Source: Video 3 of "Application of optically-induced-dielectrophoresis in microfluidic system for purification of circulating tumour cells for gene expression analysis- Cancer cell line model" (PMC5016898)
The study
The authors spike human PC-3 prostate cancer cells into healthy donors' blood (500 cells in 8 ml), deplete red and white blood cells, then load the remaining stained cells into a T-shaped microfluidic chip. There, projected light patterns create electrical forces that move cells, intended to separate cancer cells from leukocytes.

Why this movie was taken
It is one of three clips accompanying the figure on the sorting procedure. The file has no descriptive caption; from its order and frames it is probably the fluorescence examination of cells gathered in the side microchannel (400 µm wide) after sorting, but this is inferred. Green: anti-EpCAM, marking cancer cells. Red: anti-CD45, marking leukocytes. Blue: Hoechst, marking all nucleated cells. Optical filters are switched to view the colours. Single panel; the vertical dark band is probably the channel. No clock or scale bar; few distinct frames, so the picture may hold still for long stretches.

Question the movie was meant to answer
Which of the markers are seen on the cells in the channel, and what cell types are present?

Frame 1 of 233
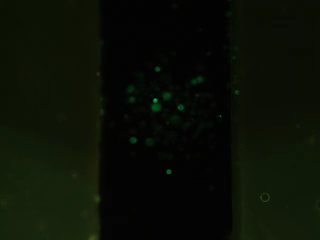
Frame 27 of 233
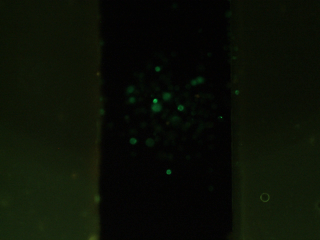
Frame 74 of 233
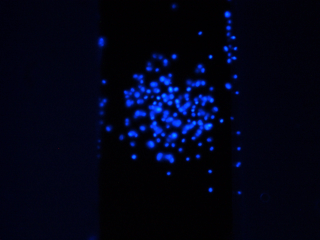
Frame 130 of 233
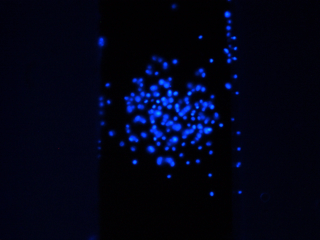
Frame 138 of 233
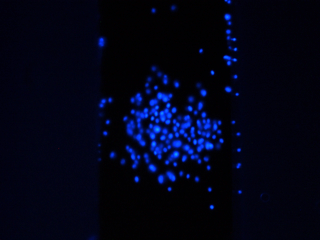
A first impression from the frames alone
Equally sharp, well-separated nuclei differ strongly in EpCAM, and some show neither marker clearly. The earlier notes left focus, overlap and drift as explanations for weak EpCAM. The isolated cells largely remove overlap and matching errors, and reduce the focus problem. Seen: the compact cell leading the group has a crisp EpCAM rim around a sharp nucleus. Two similarly sharp nuclei nearer the wall carry at most a faint haze. In the outer wall row, which barely moves between filter views, one nucleus matches a clear EpCAM spot and others match weak ones, but several lower in the row have no obvious EpCAM or CD45 signal. Inference: at least part of the EpCAM spread is probably real or due to staining rather than defocus. The double-dim cells could be EpCAM-low PC-3 cells, poorly stained leukocytes, or nucleated red-cell precursors if any were present. Wall glow could hide weak label. This matters because purity cannot be read from CD45 absence alone.

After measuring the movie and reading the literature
Sorted cancer cells vary widely in marker
In a harvest reported as pure prostate cancer cells, 10 of 13 hand-picked separate nuclei carry at most 16% of the leading cell's EpCAM signal and 3 of 9 nuclei along one wall show no detectable EpCAM or CD45, but what those faint cells are cannot be told from the film.

The film inspects cells gathered after a light-driven sort meant to give pure PC-3 cancer cells. What the faint cells are, and why they are faint, cannot be tested here: the film is a few stills with no tracker, focal stack or separate CD45 view.

What is seen is clear. The leading cell carries EpCAM 1706; the two nuclei near the wall carry 94 and 247 with comparable Hoechst, so they are faint rather than negative. Of 13 separate nuclei I picked by hand, 10 lie at 18-269. Blur conserves total light, so defocus cannot make this gap. In the outer wall row, 1 of 9 nuclei is bright, 5 are weak and 3 lie within noise for both markers; label below 6-10% of the bright wall cell could hide in the glow. Hoechst saturates, so matched sharpness is approximate.

Video 1 shows that a tenfold gap can exist before sorting. Two nuclei of equal width and similar Hoechst differ tenfold in EpCAM in two filter views, neither with clear CD45. Both cells are large in bright field. This is one pair, and a few other objects are also wide, so its PC-3 identity is likely but unproven. The faint cell was swept away with the leukocytes. That cuts both ways: a possible cancer cell was lost, but cells of that kind were not collected, so it does not directly explain the faint cells in Video 3.

Those may be PC-3 cells with weak label, cells that lost label to light, or blood cells carried over. Cells are picked because they glow green, which favours the last two. The red channel is not fully clean: five faint free cells show a small excess, far below typical leukocytes but not zero, so weak CD45 is possible. Apoptotic EpCAM-/CD45- blood cells are known to remain after CD45 depletion. On the other side, CD45 mRNA was not detected in three sorted samples.

The paper prints these views in Fig. 5 XI-XII, calls all cells EpCAM-positive and claims up to 100% purity. It names no double-negative class, although the same group later studied one. Variable EpCAM in cell lines is known too. What is left as new is a per-nucleus reading of this purity image. It is a caution against scoring purity by absence of CD45, not new cell biology. Pre-labelled PC-3 cells would settle identity.

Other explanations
1. Carried-over blood cells with weak or no CD45, including apoptotic leukocytes: about 35% as the main source of the faint small nuclei, about half for the 3 double-negative wall nuclei. For: leukocyte-like width; small red excess in several faint cells; Video 1 has a leukocyte-sized nucleus faint in both (green 39, red 81); such cells are documented after CD45 depletion, and the one faint large cell followed was not collected. Against: CD45 mRNA not detected in 3 sorted samples, but those are other samples and a few low-CD45 cells might be missed.
2. Loss of green label by repeated light exposure or antibody shedding after collection: about 20% as main cause. For: cells are picked because they glow green, so cells at 6% of the leader would hardly have been chosen. Against: a tenfold spread exists before collection (one pair). Not testable on stills.
3. Defocus or overlap alone: under 5% for isolated cells.
4. Wall glow: can hide up to about 6-10% of the bright wall cell, not a cell like it.
5. Filter or Hoechst bleed making the haze: under 10%; 38 CD45-type objects in Video 1's green-only view give median 0.8 v 77 for the cancer cell.
6. Nucleated red-cell precursors: under 10%, no evidence here.

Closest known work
Nearest: PMC11852382 (opened): EpCAM-/CD45- cells are plentiful after CD45 depletion, also in healthy donors, mostly apoptotic with condensed nuclei, though minimal in fresh blood; same depletion principle, different device. PMC6266761 (opened, passages): the same group later isolates CD45neg/EpCAMneg cells from patients and healthy donors by light-driven sorting; there they are the target. PMC10101999 (opened, passages): EpCAM of PC3 and other lines varies between measurements and institutions (recovery 12-83% for one line). Abstract openings only: PMC5053545, PMC6235023, PMC8196640. What is left as new is only the per-nucleus reading of this paper's own purity image: 10 of 13 and 3 of 9, plus one discarded faint cell. I found no such re-examination in my searches.

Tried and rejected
Nuclear size as an identity test in Video 3: not usable, since bright cells are also narrow and Hoechst saturates. Local-maximum green at all 107 group nuclei (20 above 30 units, median 10.5): contaminated by neighbours, so not used for the claim. Red flux with an integer-median background gave a larger red excess in faint cells; with mean background and an empty-spot null it shrank but did not vanish. A CV over 'sharp isolated' cells in a check is unreliable because some Hoechst fluxes were negative. In a check I first measured the wrong spot for the dim large cell of Video 1; a check corrects it. Bleaching: not testable on held stills.

